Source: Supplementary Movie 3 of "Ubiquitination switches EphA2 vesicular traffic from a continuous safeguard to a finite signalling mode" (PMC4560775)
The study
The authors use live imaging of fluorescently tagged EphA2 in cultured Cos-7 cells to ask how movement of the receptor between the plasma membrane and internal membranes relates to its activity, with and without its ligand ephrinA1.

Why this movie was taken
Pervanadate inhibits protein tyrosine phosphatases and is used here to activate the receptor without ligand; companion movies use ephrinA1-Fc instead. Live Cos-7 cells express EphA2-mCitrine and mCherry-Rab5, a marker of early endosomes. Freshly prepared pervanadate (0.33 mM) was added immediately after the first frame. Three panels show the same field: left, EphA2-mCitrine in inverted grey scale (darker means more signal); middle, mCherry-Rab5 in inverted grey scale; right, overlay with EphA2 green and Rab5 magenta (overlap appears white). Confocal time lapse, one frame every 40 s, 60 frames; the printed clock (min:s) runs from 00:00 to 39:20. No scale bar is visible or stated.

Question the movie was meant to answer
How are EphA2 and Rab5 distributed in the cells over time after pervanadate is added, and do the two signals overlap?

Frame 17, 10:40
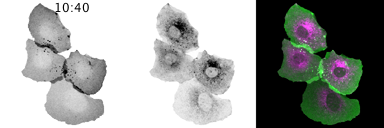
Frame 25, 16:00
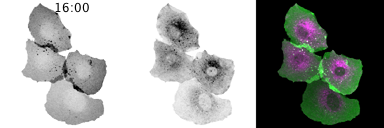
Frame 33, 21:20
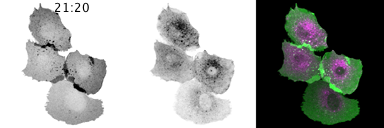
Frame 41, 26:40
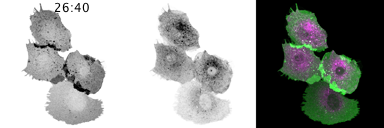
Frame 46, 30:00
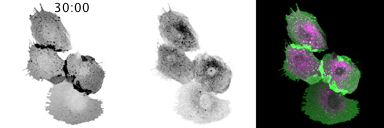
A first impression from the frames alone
The weakest EphA2 expresser retracts only slightly and then re-spreads while its neighbours collapse. Frames: the lowest cell's margin becomes finely serrated at about 19 minutes. From about 32:40 its tapered end and notches fill in and it stays spread, while the other three contract strongly in the same medium. It also has the lowest EphA2 signal and few EphA2 vesicles. Established: phosphatase inhibition raises tyrosine phosphorylation on many proteins, so all cells should be affected. Inference: receptor level may set how far the contractile response goes, or this cell may clear oxidant and recover phosphatase activity sooner. It may also spread passively as its contracting neighbours vacate space or pull on it.

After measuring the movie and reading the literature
One cell of four barely pulls in
After a drug that blocks tyrosine phosphatases, one of four cells starts to pull in no later than its neighbours but soon stalls, and one of its ends creeps back out for about seven minutes before pulling in again; one cell cannot show whether its slightly lower receptor level is the reason.

Tests that would decide the cause cannot be run here: there is one pervanadate movie, four cells, and no untransfected cell, kinase-dead receptor or phosphotyrosine sensor. The correlation test that could be run does not support a graded effect of EphA2 level (+0.2 or -0.4, n=4). 

Pervanadate blocks tyrosine phosphatases generally, so all cells should respond, and 4 of 4 do. In 1 of 4, the lowest cell, the free edge moves in only 0.95 px by the end, against 4.4 to 6.4 px in the others. By mask area the right cell loses slightly less (7% against 9%), but its ruffles inflate the mask. The Rab5-marked body of the lowest cell shrinks as much as the right cell's. So it is the free margin, not the whole cell, that is spared. 

The margin becomes jagged from about frame 31 and smooths after 49. The right end pulls in 1.5 px by frame 46, returns to -0.3 px by frame 56, then pulls in again. That return, 1.19 px, is the largest of the four cells; the next is 0.95 px in the right cell, at the end. But "re-spreads" does not describe the cell: the left margin keeps retracting and total area does not recover. 

I had read this as a delayed version of the neighbours' ruffling. The test went against me. The lowest cell starts no later than the top and right cells, then stalls. Most of the return also precedes the EphA2 brightening of its rim, which continues as the end retracts again. 

Does receptor level explain the stall? The cell is the dimmest (74 units), but the left cell, 16% brighter, retracts most, and the brightest cell has one side that hardly moves. Rab5 level is confounded, and this is also the largest cell. The paper's fixed cells with only endogenous EphA2 look shrunken by 20 min, which suggests that ectopic receptor is not required, an inference from stills. Pervanadate reportedly activates SRC kinases directly, another possible route. Phosphatase recovery is untested. 

The source paper uses this movie for scant Rab5 entry and does not discuss the difference. The safest conclusion is one cell's weaker edge retraction with a brief local return, probably ordinary variation. Scoring many cells against EphA2 and Rab5 levels, for longer, would be needed to claim more.

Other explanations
1. EphA2 level sets the extent: about 0.14. For: lowest expresser moves least (1 of 4); onset on time followed by a stall would fit a threshold; EphA2 activation depends on expression (Fig. 2a). Against: next-dimmest (86 vs 74) moves most and the brightest less; rank correlation +0.2 (free edge), -0.4 (area), n=4, no power. Fixed cells stained for endogenous EphA2 look shrunken, though there is no measurement there. 
2. Transfection load or Rab5 level: about 0.08. For: Rab5 is half that of the others. Against: rank correlation 0.4 or 0. 
3. Geometry or adhesion: about 0.12. For: largest cell at frame 1 (1892 px against 1360-1496). Untested. 
4. Local recovery of phosphatase activity or oxidant clearance: about 0.04. For: the right end returns without rim brightening at first. Against: the left edge keeps retracting at the same time, and the return reverses. No phosphotyrosine or oxidant readout, so neither excluded nor supported. 
5. Passive spreading or pulling: about 0.02. The right end faces empty background, not vacated ground; the upper-left contact is unmeasurable because labels switch. 
6. Drift or focus artefact: under 0.02. Left and right edges move differently and the bottom edge moves only 0.2 px. 
Tests needed but unavailable: many cells, untransfected and kinase-dead controls, a live phosphotyrosine or oxidant sensor, longer imaging.

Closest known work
Nearest: PMC4560775 (opened, the source): expression-dependent EphA2 activation and general pervanadate shape change visible in Supplementary Fig. 5; what is left is one weak responder with a partial, temporary edge return, not described there. PMC3360045 (opened, passages): live cells with EphA2 and a PTP1B inhibitor for 1 h gain phosphotyrosine reporter overlap at contacts; no retraction against EphA2 level in the passages read. PMC4058079 (opened, passages): EphA2/EphA4-Vav2-RhoA needed for cell-cell repulsion; contact driven, no pervanadate in passages read. PMC7619190 (abstract; one passage): pervanadate also oxidises and activates SRC kinases directly, so a route without EphA2 is plausible; no cell shape data in the passage. No search hit reported this behaviour; the searches cover open titles and abstracts only.

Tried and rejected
My own first reading, a late weak copy of the neighbours' ruffling, was tested and dropped: onset is not late, and rim brightening follows most of the return. Watershed area ranks the right cell as least affected (7% vs 9%); kept in the report but judged inflated by ruffles and halo. Apparent area gain at f55-58 rejected as recovery: label switching in the upper-left contact. Apparent 1.0 px return at 150-190 deg in a check borders that contact and is not relied on. Left-cell onset at frame 18 and its -4.28 px value at frame 17 are ray errors. Absolute spot count biased against dim cells. Whole-field area falls to 0.946 and 0.85 (ligand movies) and 0.806 (pervanadate) of frame 2, but over different times, with different stimuli and in one case a mutant receptor; not controls.

